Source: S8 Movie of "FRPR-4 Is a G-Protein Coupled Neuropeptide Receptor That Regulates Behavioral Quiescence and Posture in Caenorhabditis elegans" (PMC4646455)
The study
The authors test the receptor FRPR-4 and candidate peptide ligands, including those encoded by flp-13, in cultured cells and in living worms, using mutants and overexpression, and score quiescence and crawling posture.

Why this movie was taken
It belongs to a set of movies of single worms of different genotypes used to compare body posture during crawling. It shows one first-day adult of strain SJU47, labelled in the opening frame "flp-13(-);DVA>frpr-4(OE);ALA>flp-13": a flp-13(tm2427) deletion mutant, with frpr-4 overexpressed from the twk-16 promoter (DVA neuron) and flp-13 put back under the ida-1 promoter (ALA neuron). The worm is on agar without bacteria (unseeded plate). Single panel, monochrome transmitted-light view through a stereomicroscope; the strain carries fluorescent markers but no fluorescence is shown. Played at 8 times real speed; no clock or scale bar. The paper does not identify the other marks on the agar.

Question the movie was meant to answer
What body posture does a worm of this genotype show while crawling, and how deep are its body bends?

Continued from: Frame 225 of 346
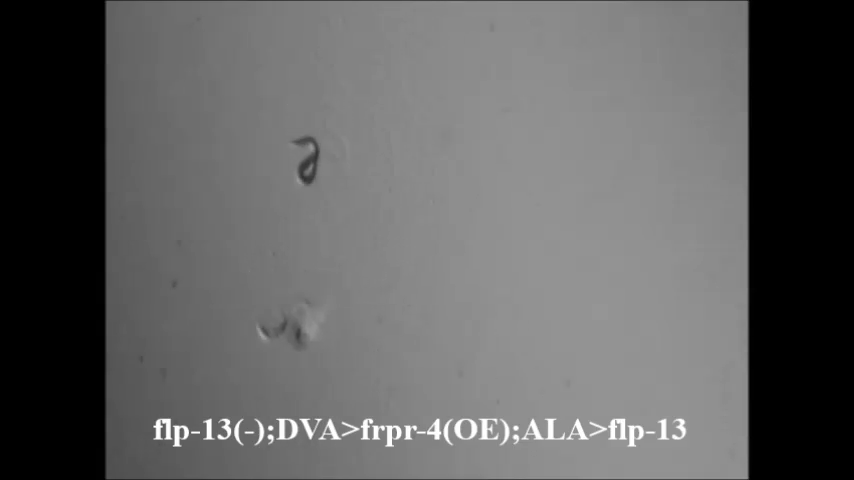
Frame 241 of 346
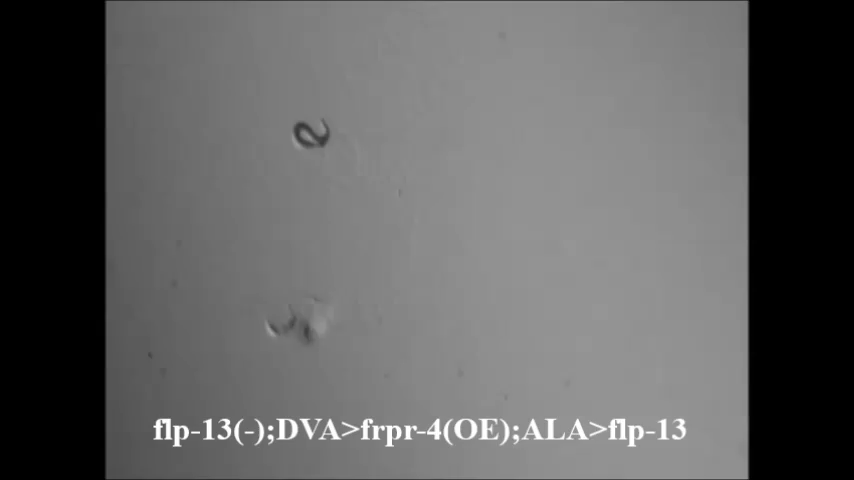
The worm leaves one loop and closes another within a single undulation, so looping has recurred on successive cycles here. The head hook stays open, answering the question left by the last note, and its bend passes back into the midbody while the old loop unwraps at the tail. That unwrapping shows the old loop curved opposite to the hook, as inferred earlier. The head then swings to the other side and curls until it meets the midbody. By the end, the free tip beyond the loop, probably the head, arches the opposite way while the tail is drawn in, with no visible reversal.

Both loops close toward the same body side, with only an open bend between them, which strengthens the side bias. Inner-side muscle probably again contracted longer or harder before its opponent took over, and net displacement against the agar mark is small. Persistent one-sided excess would fit altered DVA feedback or biased head steering, but FLP-13 dependence remains untested in this worm.

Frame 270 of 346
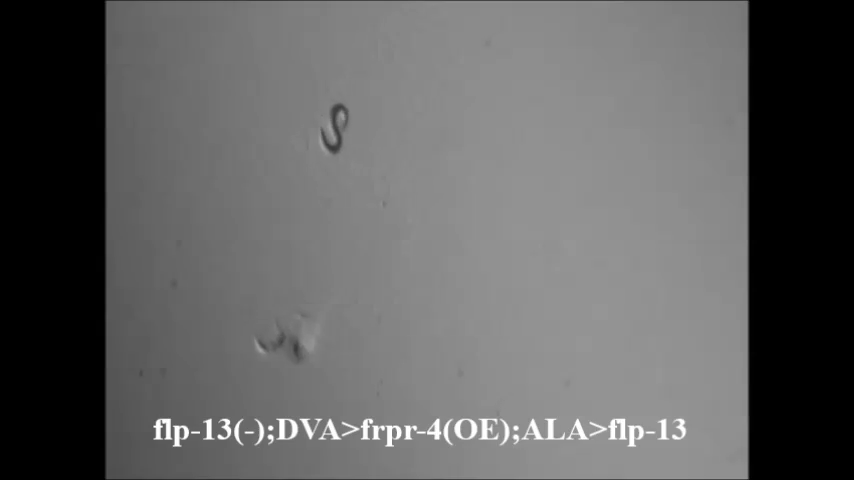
The worm crawls out of its loop and passes through more than a full bending cycle before the head curls tightly again. The free tip leads away while the old loop unwraps at the opposite end, confirming it as the head. That end is then drawn forward, leaving a curved groove where the looped body had lain, with no visible reversal.

The next favoured-side bend stays open as a deep U, breaking the run of loops on successive cycles. The opposite bend is also deep, with the head hooking well round before it switches sides. The head then curls toward the favoured side until its tip lies close to the body, though contact cannot be resolved. Strong bending is therefore not confined to one side; the bias probably lies in how often the head holds a bend long enough to close it.

Against the agar mark, net progress is only about two-fifths of a body length, so deep bends yield little net travel. This fits excess bend drive through DVA, with steering superimposed, but does not identify FLP-13 as the cause.

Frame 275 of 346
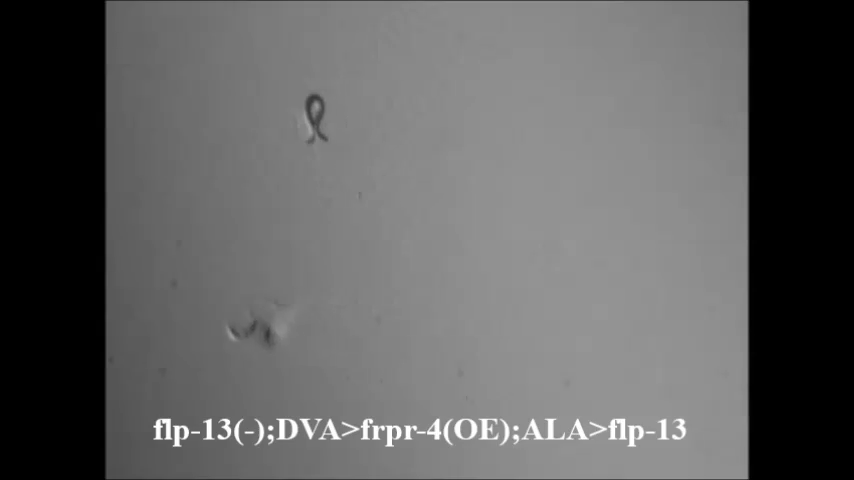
The worm closes its favoured-side head bend into a loop, then carries on through it, so the gap left at the last note was the start of looping and not another open U. The head tip reaches the midbody and slides past it while the rear bend runs off the tail. That end is drawn in round the curve, confirming it as the tail, with no visible reversal.

The plate is moved, but relative to the agar mark the loop stays nearly in place while each end advances by roughly a quarter to a third of a body length. If the body touches itself without crossing, the head now flares opposite to the loop, so the opposing head muscle has probably taken over.

The handover thus comes late, after contact, but still comes, so the rhythm generator is intact. Stronger bend drive through DVA would fit, as would a steep search turn.

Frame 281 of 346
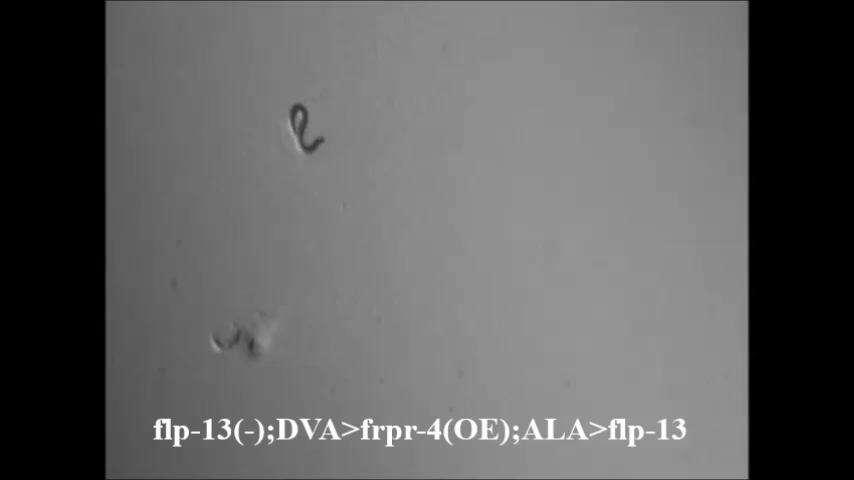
The worm crawls forward out of its loop as the head carries its flare into a new hook. Both ends were free beyond the point of contact. The tail is drawn in first until it can no longer be told apart from the body it lies against, leaving a pale groove where it projected. The head meanwhile extends, and its tip turns back up beside the loop. There is no visible reversal.

Relative to the agar mark, which moves with the plate, the closed bend stays nearly in place and each end advances by roughly a sixth of a body length, so thrust passes through the loop with little slip. The groove continues the line of the outer limb of the loop, which favours touching over crossing. The hook then curves opposite to the loop, and the opposing head muscle has probably taken over.

This repeats the earlier escape: contact delays neither the next half-cycle nor propulsion visibly. That fits deeper bending with intact alternation, but does not separate DVA feedback from steep steering.

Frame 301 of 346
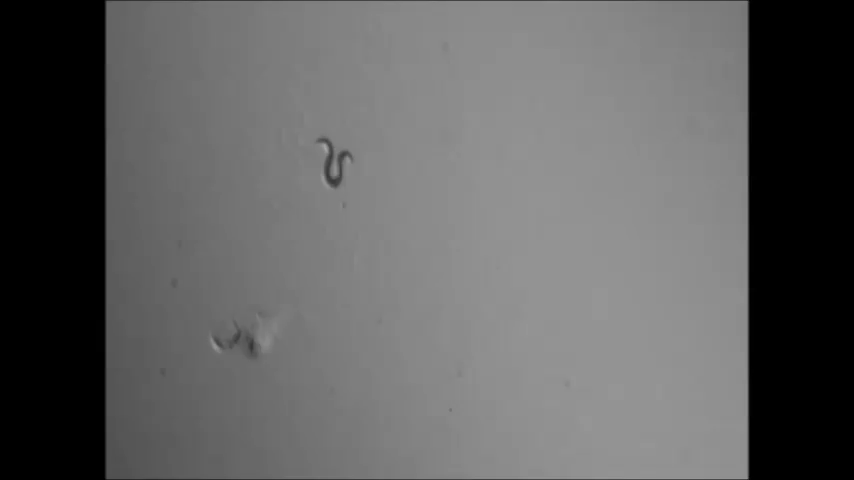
The worm unwinds its loop and completes about one further bending cycle without closing another, so the wave turns back into travel. The loop opens as the tail is drawn round and over its curve, and the hook that had formed at the head passes back as the opposite bend. This confirms the head-tail order and supports self-contact over crossing.

The next favoured-side head bend stays fairly open while the body stretches into a longer S. The head then hooks deeply to the other side, but its tip turns back before contact, leaving an open U. The deepest new bend is thus on the non-favoured side, which supports strong drive to both sides, with intermittent looping added to one.

With the plate almost still, the body shifts by nearly half its length against the agar mark and leaves a faint curved groove behind its tail. Prompt side switching probably restored thrust. This would fit raised bend depth through DVA with varying head steering, but FLP-13's role remains unproven.

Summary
In *C. elegans*, body-wall muscles contract alternately on the two sides, driven by motor neurons and shaped by stretch feedback, which passes bends from head to tail. From other work, DVA is a stretch-sensing interneuron that tunes bend depth, and overexpressing its peptide NLP-12 deepens bends and causes bouts of coiling (PMC4148232). This worm overexpresses FRPR-4 from a DVA promoter and has FLP-13 restored from a promoter active in ALA and some other neurons.

Times are frame numbers, because the footage has no clock. The worm crawled forward in deep S-bends from the start (frames 1-53). By frame 75 its head had curled until the body closed on itself, and two more loops by frame 121 turned it almost in place. It then alternated between travel and looping: another loop at frames 142-149, open bends at frames 181-203, loops at 214-227, 233-244, 271-281 and 305-317, and open travel around frame 292 and from 321 to the end. Each loop was left by forward crawling into an opposite bend, with no visible reversal or quiescence. Wave order therefore survived while bend depth fluctuated.

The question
The worm crawls in a compact, strongly curved posture, with deep bends on both sides that are sometimes deep enough to bring the body into contact with itself. When not looped it typically spans only about 0.63 of its body length (usually 0.52-0.77), and it forms closed loops in about a quarter of the frames that show it. Frames 1, 198 and 301 show deep open bends; frames 75 and 225 show closed loops. Shallower, longer waves appear around frames 131 and 194.

The companion films give a comparison. A wild-type worm typically spans about 0.89 of its length and coils only briefly. A *flp-13*(-) worm with FRPR-4 in DVA but no restored peptide spans about 0.92 and does not loop. A worm with FRPR-4 in DVA and its own *flp-13* spans about 0.60 and also loops. The present worm thus bends like the one with native FLP-13, as expected if restored peptide acts through FRPR-4 in DVA. These are single worms filmed separately, so the comparison is suggestive; it does not show directly that ALA is the source or DVA the only site. Search turns on food-free agar could contribute to the looping.

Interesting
1. All eight loops (frames 75-317) closed toward the same body side, although deep open bends occurred on both sides. About half of the favoured-side bends from the first loop to the last became loops; none of the opposite ones did. Head bending may be biased, perhaps ventrally, as in omega turns, although those usually follow a reversal (PMC4148232) and none was seen here. I am fairly sure of the bias but not of the side. Higher magnification, with the vulva as a ventral landmark, would test this.

2. The worm slid forward through its loops, and the opposite head bend followed (frames 219-224 and 275-281). The rhythm may tolerate extreme curvature, with only the side switch delayed. I am fairly sure of the escape but not of the delay. Curvature kymographs with calcium imaging of head muscle and DVA would test it.

3. Looping came and went between travelling bouts. Peptide release or head steering may fluctuate, but a stable signal may be enough, since constant NLP-12 overexpression also gives widely varying bend angles and only occasional coiling (PMC4148232). I am sure of the variation but not its cause. Longer tracking with and without food, in matched genotypes and with ALA or DVA silenced, would separate these.

